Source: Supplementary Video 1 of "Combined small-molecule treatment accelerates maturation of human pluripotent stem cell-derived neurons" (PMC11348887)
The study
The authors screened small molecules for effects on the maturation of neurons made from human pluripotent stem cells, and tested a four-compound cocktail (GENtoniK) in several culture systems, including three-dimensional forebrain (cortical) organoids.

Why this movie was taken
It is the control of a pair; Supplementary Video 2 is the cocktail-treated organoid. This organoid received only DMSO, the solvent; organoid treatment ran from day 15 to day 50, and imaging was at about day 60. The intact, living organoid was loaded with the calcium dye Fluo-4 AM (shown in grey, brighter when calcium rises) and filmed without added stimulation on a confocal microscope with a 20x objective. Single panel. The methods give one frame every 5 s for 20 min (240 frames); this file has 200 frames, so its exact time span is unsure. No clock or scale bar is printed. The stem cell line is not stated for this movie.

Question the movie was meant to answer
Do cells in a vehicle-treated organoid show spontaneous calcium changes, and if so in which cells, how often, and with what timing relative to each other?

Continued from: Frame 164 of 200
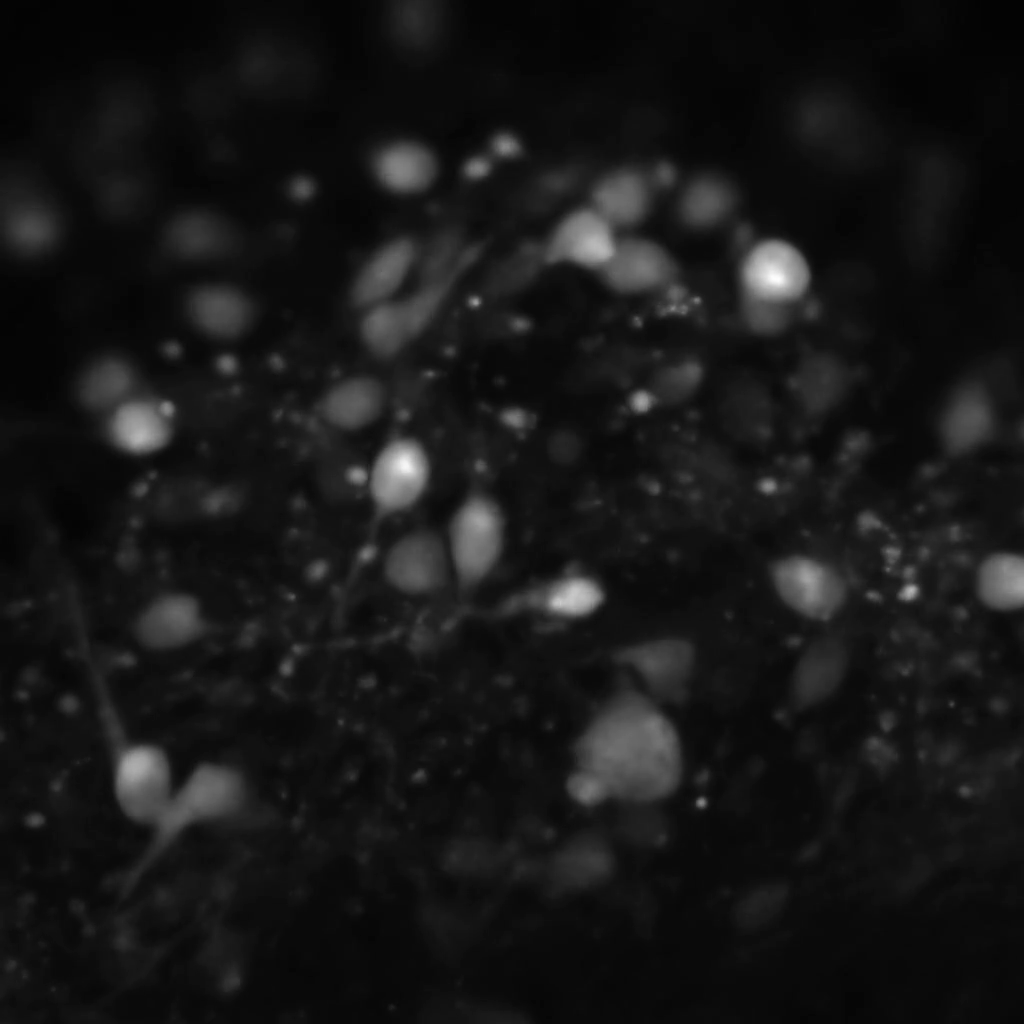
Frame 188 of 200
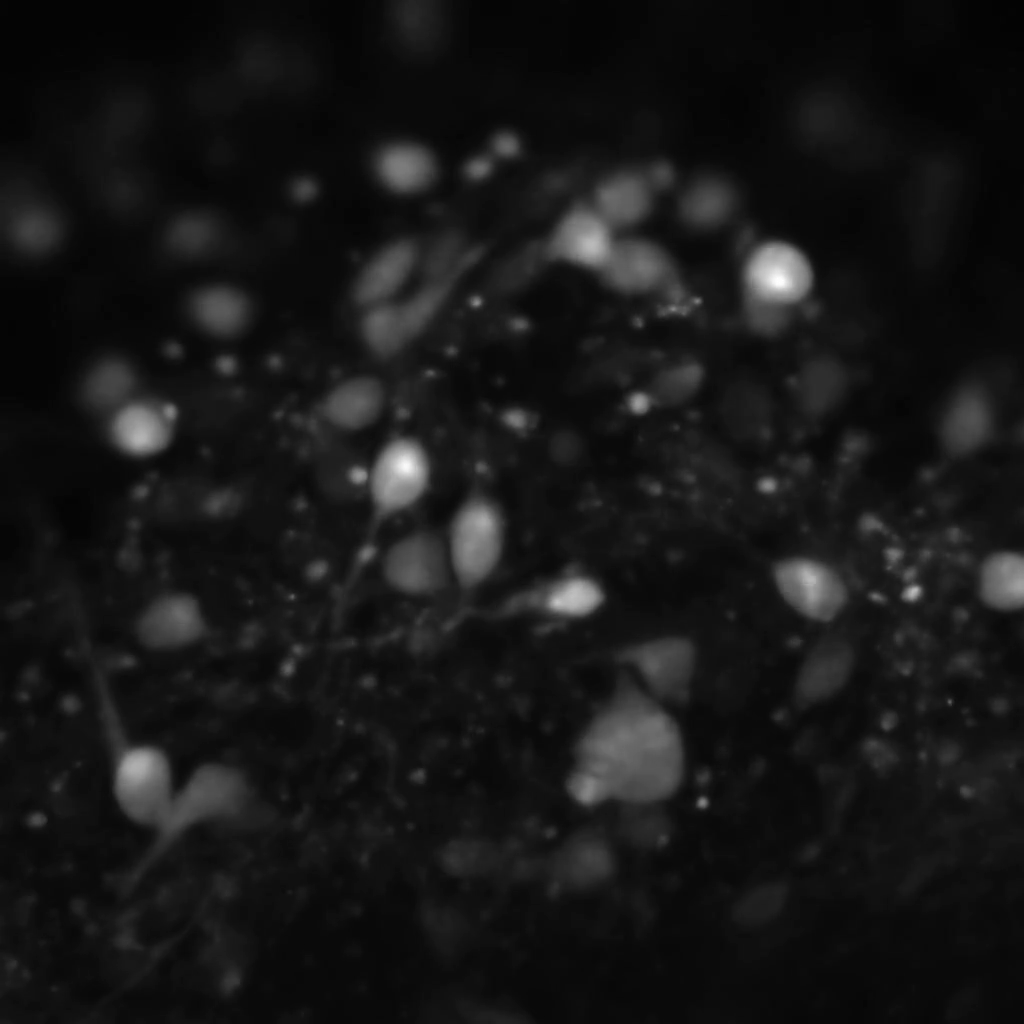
The tapered cell beside the long-neurite soma ends its second plateau, falling at frames 170-174 after about 70 s if frames are 5 s apart, and settles slightly above its earlier rest level. Its outline becomes less distinct again because its dye signal drops. The oval cell then gives a third transient, at frames 182-184: this one lasts only 10-15 s and gains nearly half above rest. Its onsets are thus separated by about four and then almost six minutes, so it signals repeatedly but without a clear rhythm, and its events range from brief to long.

Small bodies among the neurites also flash, one jumping at frame 168 and fading over about 40 s, and another rising at frames 175-178. None lights together with the oval or tapered cell, and the cells clustered at the tissue edge do not join. The silence of most somata cannot be checked against dye loss, because the file's overall brightness is held constant and would hide bleaching. Depolarizing the cells with potassium would test whether quiet cells can still admit calcium and whether the dye would report it.

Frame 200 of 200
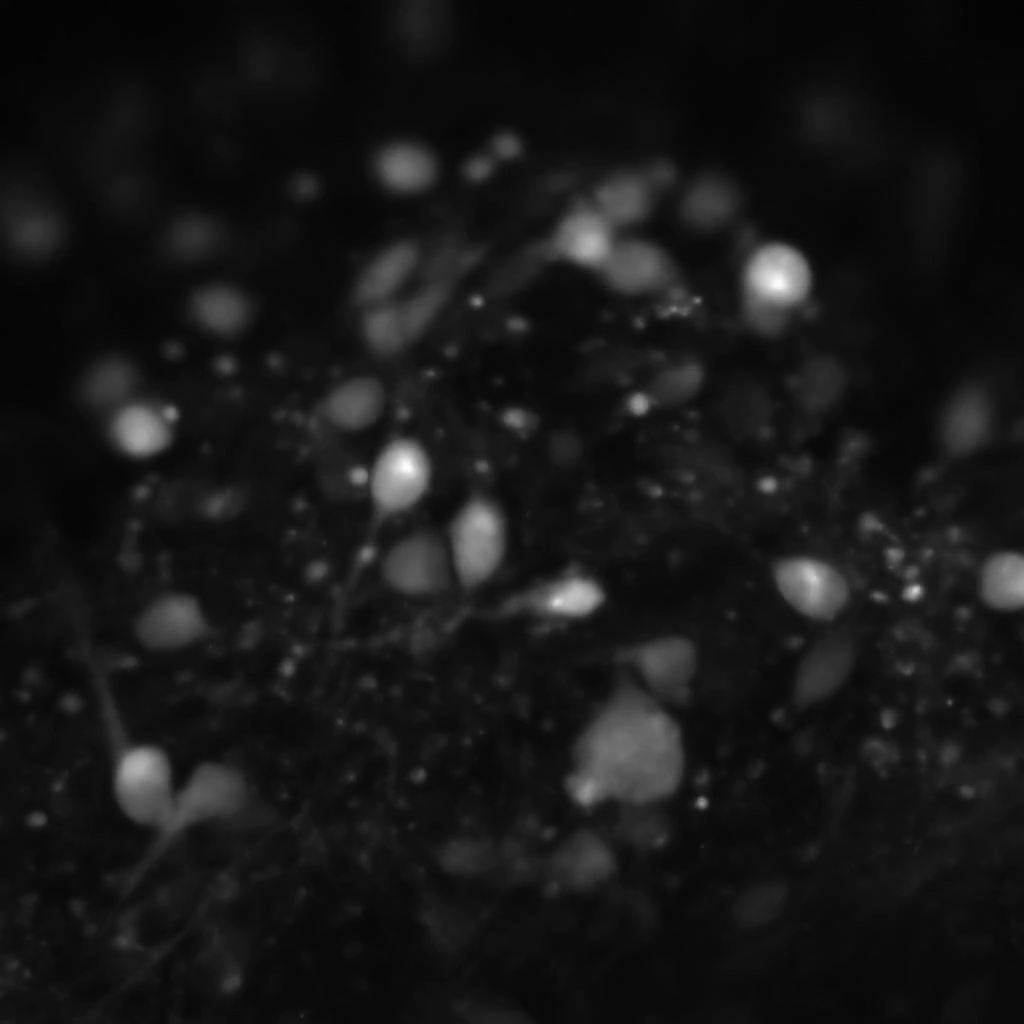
Most cells end the recording quiet. A small body close to the oval cell flashes at frames 196-197 and is fading by frame 200, and a patch at the base of the bright tapered cell's process rises by about a third at frames 193-195 and stays up; whether that is calcium in its own process or another structure against it is unclear. The oval cell itself does not signal again.

In about 16.5 minutes, if frames are 5 s apart, at least four soma-sized cells gave convincing transients, the oval cell three times and the tapered cell beside the long-neurite soma twice, besides one long neurite and several small bodies. Each ran on its own schedule. Stem-cell-derived human networks have been seen to pass from asynchronous to synchronous activity as they mature [PMC5845705], so sparse connections are the likeliest reason for the lack of shared timing, and weak excitability for the many silent cells.

The brightest somata stayed bright throughout. Because Fluo-4 reports intensity alone, high calcium cannot be separated from heavy dye loading. One plane in one organoid also cannot show how typical this activity is, or whether the cocktail changes it; that needs replicate organoids under both conditions.

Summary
Cells in the outer part of this solvent-treated cortical organoid signalled sparsely and separately over about 16.5 minutes, if frames are 5 s apart. Pumps and exchangers normally keep resting calcium low, while channel opening, transmitter action or store release can raise it, brightening Fluo-4. Most of the dozens of visible somata showed no clear event, and the brightest stayed bright throughout, from raised calcium or heavy dye loading.

A thin neurite lit along its length at frames 9-10. The tapered cell beside the long-neurite soma stepped up at frames 27-29, held for about five minutes to frame 89, and stepped up again at frames 157-172. A small edge cell nearly doubled at frames 32-33. A small oval cell signalled at frame 65, from frame 113 to 132, and at frame 183. A cell hidden in the background was active at frames 127-149, and small bodies, probably neurite swellings, flashed at other times. Near frame 30 the outer cells brightened as the inner ones dimmed, which fits tissue tilt rather than a wave. Sparse synapses and weak excitability in young neurons probably explain this pattern, but poor health of the silent cells remains possible.

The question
Yes: at least four soma-sized cells, one long neurite and several small bodies of unknown type changed calcium spontaneously. Most cells gave no event; the oval cell gave three, about four and six minutes apart, and the tapered cell two. Events lasted from 10-15 s to about five minutes. Clear views are the oval cell at frames 108, 122 and 137 and the tapered cell at frames 156, 165 and 176. Onsets were scattered and touching neighbours did not follow. Four signals ended within about 15 s near frame 88, but that much clustering is expected by chance.

The movie answers in part. It shows isolated, mostly slow signalling without clear coordination, but 5 s sampling could miss brief spikes, markers are lacking, and the file's overall brightness is held constant, which would hide bleaching and weaken any rise shared by the whole field. One organoid cannot represent the condition or show what the cocktail does.

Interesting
1. The oval cell and the cell near the bulb were nearly invisible between their transients, so low resting signal does not mean an unresponsive cell. Choosing somata by brightness would miss them. I am fairly sure. Depolarizing the cells with potassium, with a nuclear label to find every cell, would test how many more are hidden.

2. The tapered cell moved between two calcium levels, with steps of about 10-15 s and plateaus of about 70 s and five minutes, and the oval cell's longest event also ended abruptly. I am fairly sure the steps are real, because the touching soma does not share them; the mechanism is unknown. Voltage imaging with L-type channel block, sodium channel block or store depletion would separate prolonged depolarization, firing and store release.

3. One neurite lit along at least seven soma widths within about 5 s, although no soma could be matched to it. A spike is the simplest cause, which would mean that some cells fire while visible somata look quiet. I am sure of the event, unsure of the cause. Faster imaging with and without tetrodotoxin would test it.

